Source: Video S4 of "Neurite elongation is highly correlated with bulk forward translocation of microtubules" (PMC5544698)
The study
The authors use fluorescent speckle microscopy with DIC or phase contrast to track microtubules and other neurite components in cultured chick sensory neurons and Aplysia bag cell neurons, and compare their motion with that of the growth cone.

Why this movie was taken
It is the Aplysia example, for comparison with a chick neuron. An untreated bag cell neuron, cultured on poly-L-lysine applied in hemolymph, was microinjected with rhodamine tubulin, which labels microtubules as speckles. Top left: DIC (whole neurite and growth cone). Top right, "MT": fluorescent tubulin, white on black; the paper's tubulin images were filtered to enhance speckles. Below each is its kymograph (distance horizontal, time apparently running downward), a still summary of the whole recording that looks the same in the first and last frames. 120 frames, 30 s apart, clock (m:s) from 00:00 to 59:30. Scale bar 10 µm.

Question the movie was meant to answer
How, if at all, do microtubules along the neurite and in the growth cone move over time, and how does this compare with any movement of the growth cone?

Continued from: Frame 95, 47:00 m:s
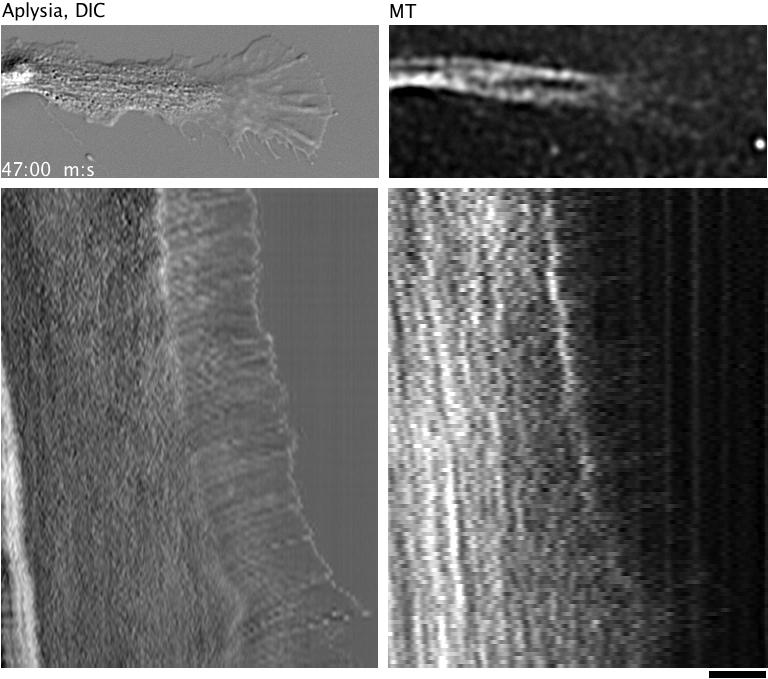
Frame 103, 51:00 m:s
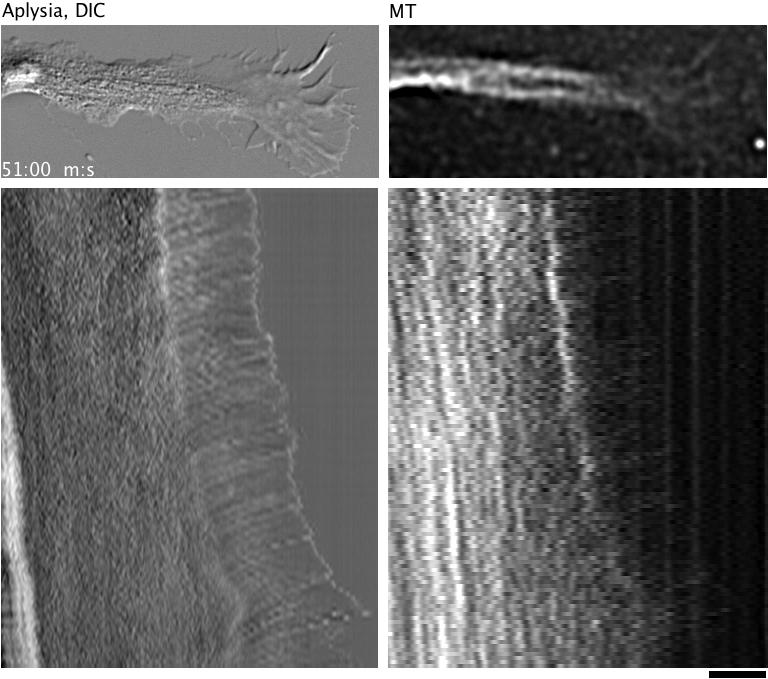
The growth cone's distal microtubules now extend into the enlarged periphery, and the central domain follows part of the way, possibly the start of engorgement. The granular domain tapers and reaches about 2–4 µm farther. The frayed bundle end gathers into a narrower strand by 48:30 and extends roughly 4–6 µm, mostly by 49:30. The axial front meanwhile gains only about 1 µm until 49:30, then about 3 µm by 51:00, so most of the microtubule advance precedes this latest protrusion.

The kymograph's shaft speckles keep their slow drift of about 0.1 µm/min, which would account for only about 0.4 µm. The distal jump must therefore involve distal stretching of the array, sliding, assembly or straightening of bent microtubules; the blurred distal signal cannot distinguish these. In the periphery, both DIC features and tubulin speckles still move rearward, at roughly 3–4 µm/min, so microtubules that enter it are working against the flow.

The periphery also divides. One flank gathers into thick curved folds, with a thin microtubule strand beside them at 50:30, while the other spreads as a ribbed lobe. From 49:30 the main strand bends toward that lobe, probably through stronger actin–adhesion coupling there, though adhesion is not visible.

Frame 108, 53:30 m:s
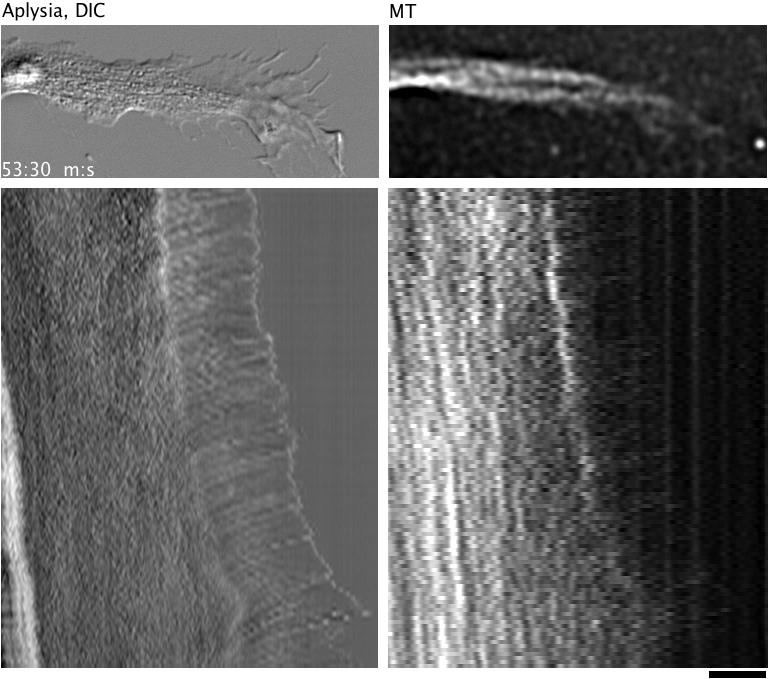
The growth cone's microtubules keep extending into the distal lobe while the periphery narrows around them. A faint strand runs nearly straight along the growth axis at 51:30–52:00, with wisps diverging toward the lobe. By 53:00 the bundle's brighter end lies roughly 4–5 µm farther forward than at 51:00. A small loop forms beside it, probably from microtubules buckling as retrograde flow or local contraction pushes back. By 53:30 fainter, curved strands extend about 8 µm beyond the brighter end, into the lobe. At about 0.1 µm/min, the shaft's drift explains only about 0.25 µm, so local assembly, sliding or stretching must add the rest.

The organelles do not match this step. The granular domain moves forward by only about 1 µm; a small granular patch at the lobe's base by 53:00 could be organelles entering, or lifted membrane. Engorgement is therefore seen mainly in the microtubules so far.

Protrusion meanwhile gives way to withdrawal. The lobe holds its reach until 53:00 while folds thicken at its base and tip, then draws back about 3–4 µm and narrows by 53:30. The opposite flank's thick folds thin into filopodium-like spikes. Weakened adhesion or stronger contraction could explain this; neither is visible. Microtubules thus advance as the leading edge retreats.

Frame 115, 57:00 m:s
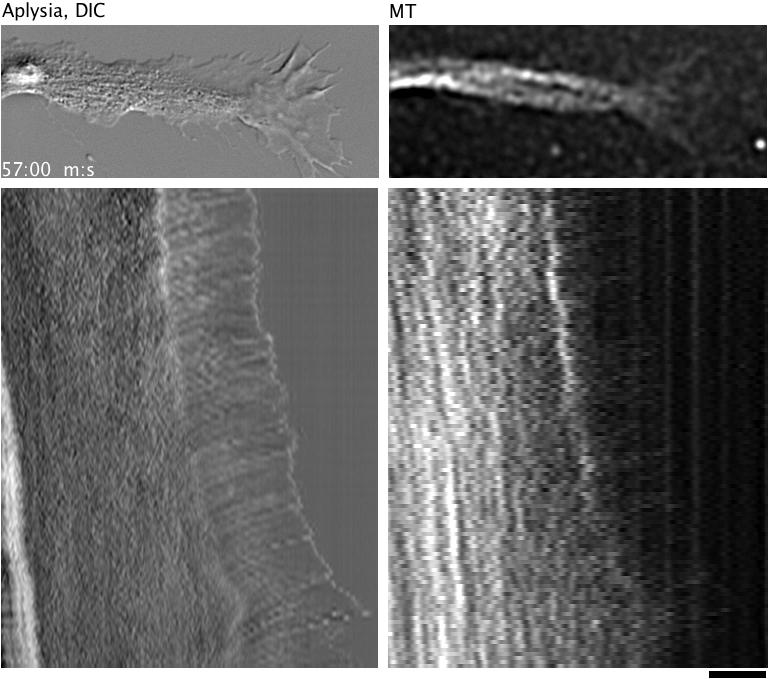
The growth cone rebuilds a broad, two-sided periphery, while the recent distal microtubule extension fluctuates and then frays. Until 55:00 the withdrawn lobe stays folded and curled at its base, probably under continued actomyosin contraction. By 56:00 those folds have largely opened into a ribbed veil spreading to both sides of the axis, and by 57:00 thick folds stand on the opposite flank. The front regains breadth more than length, consistent with renewed actin assembly after contraction eases.

The compact bright bundle end falls back roughly 4–7 µm by 55:00, when a short strand bends steeply along the lobe's fold. This is not a simple withdrawal: a hooked, dimmer end reaches nearly as far again at 55:30, the end lies only about 3 µm short at 56:00, and by 57:00 the compact end is set back once more as faint strands diverge toward both flanks. Diffuse tubulin also fills the lobe's base at 55:00–56:00. Retrograde flow, buckling, splaying or depolymerization could each contribute, and focus may add to the changes.

The granular domain keeps its position, near its most advanced so far, and the kymograph's shaft speckles show no reversal. The distal microtubule extension is thus partly a reversible excursion on top of slow array drift.

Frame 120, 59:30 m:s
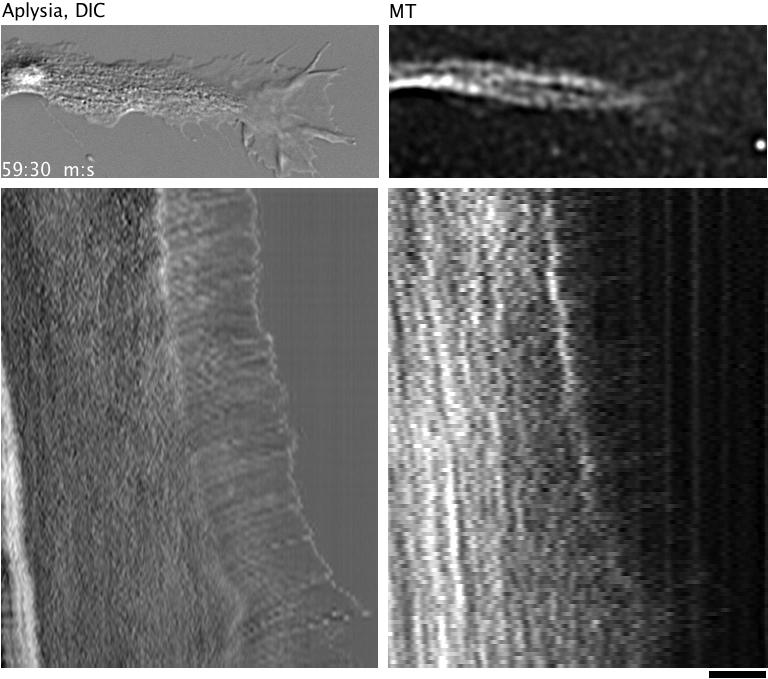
The growth cone ends the hour still remodelling its periphery, with microtubules exploring both sides of it. By 58:00 the folds on one flank merge into a single sharp fold with a tubulin strand beside it, while a second strand curves into the opposite lobe. From 59:00 that lobe spreads into a broad veil, with a thick fold near the axis and curled folds at its base. Its strand blurs by 59:30, while a faint one persists on the first flank. This again fits actin-guided, short-lived excursions. The front gains about 1 µm, and the main bundle end shows no clear step.

Over the hour, the kymograph shows shaft speckles drifting forward together, at roughly 0.1–0.2 µm/min in the first half and nearer 0.1 µm/min in the second. The distal track averages about 0.2 µm/min until it blurs near 37 min, and the granular domain moves at the same average rate. The front gains roughly 20 µm by 53 min, nearly 0.4 µm/min. The periphery does the opposite: its DIC features flow rearward at roughly 4–5 µm/min, and from about 20 min its faint tubulin speckles do too, at 3–4 µm/min. The array thus advances slowly in bulk behind a fluctuating front, while microtubules that stray into the periphery are swept back. Stretching, assembly or sliding may supply distal growth beyond the bulk drift; this movie cannot separate them.

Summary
An *Aplysia* neurite elongates as an actin-rich growth cone repeatedly protrudes and withdraws, while a microtubule and organelle-filled central domain follows more steadily. Peripheral features flow rearward at roughly 4–5 µm/min through much of the recording, whether or not the front advances. Actin, myosin and adhesion are unlabelled, so their roles are inferred from other work. Until about 17:00 the periphery reshapes its folds with little net gain. The front then advances in bursts, with pauses, including 3–4 µm by 20:00 and a sustained run of 4–5 µm from 41:30 to 47:00. It reaches roughly 20 µm beyond its start near 53:00, withdraws 3–4 µm and rebuilds its breadth. At the end its farthest tip is about 17 µm ahead and its axial edge about 13 µm.

Shaft microtubules drift forward together. A few distal microtubules enter the periphery, usually beside folds, and change sides as folds do (16:00–19:30, 28:30–35:00), often with excursions overlapping in time. From 47:00 to 53:00 the bundle tip extends 8–10 µm while organelles gain only a few. The tip then fluctuates and frays; the organelles hold, leaving the growth cone base 12–14 µm farther forward.

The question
The movie partly answers it: microtubules move in opposite directions in two places. Along the shaft, speckle tracks tilt forward in parallel at roughly 0.1–0.2 µm/min in the first half hour and about 0.1 µm/min later, while fixed background marks stay vertical, arguing against stage drift. Assembly alone would not carry existing speckles forward, so this is bulk movement. In the periphery, tubulin speckles instead move rearward at about 3–4 µm/min from 20 min on, close to the rate of the DIC features; earlier the signal is too faint to tell. The distal track averages about 0.2 µm/min to 37 min. Over the hour the granular base also averages about 0.2 µm/min, the axial front 0.2 and its farthest tip 0.3.

The central array therefore advances with the growth cone on average, but smoothly, while the front moves in bursts. The bundle end gains 10–14 µm, depending on how dim a signal is counted, whereas speckle drift accounts for roughly 4–10 µm along different parts of the shaft. Stretching, assembly and sliding remain possible for the rest. In earlier work on *Aplysia* growth cones advancing by adhesion, about 80% of microtubule advance was attributed to translocation (reviewed in PMC6275320). One untreated neuron cannot identify the driving force.

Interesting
1. Microtubule strands follow actin-rich folds (16:00–19:30, 28:30–35:00), and peripheral tubulin and DIC features flow rearward at similar rates. Both fit coupling of microtubules to actin. I am fairly confident of the association but not of its cause, and soluble tubulin in moving folds could contribute. Imaging labelled actin and plus-end markers together, then disrupting bundles locally, would test it.

2. Shaft speckles do not speed up when the front does: they drift somewhat more slowly in the second half, as the front makes its fastest run. They also show no simple speed gradient, since the proximal shaft early on moves about as fast as the bundle tip and the middle appears slower. Bulk flow may therefore be set by slow tension along the neurite rather than by each protrusion. Confidence is low to moderate, because tracks are short. Photoconverted bands with docked mitochondria, and reduced myosin II activity, would test it.

3. The bundle tip extends and then fluctuates (47:00–57:00), while organelles hold their position. Organelles might be anchored independently, or enough microtubules might remain to support them. Confidence is low, since focus, bending and splaying affect the tip. Higher-resolution imaging of microtubules, actin and organelles, repeated across cells with dynein or myosin II inhibited, would test this.

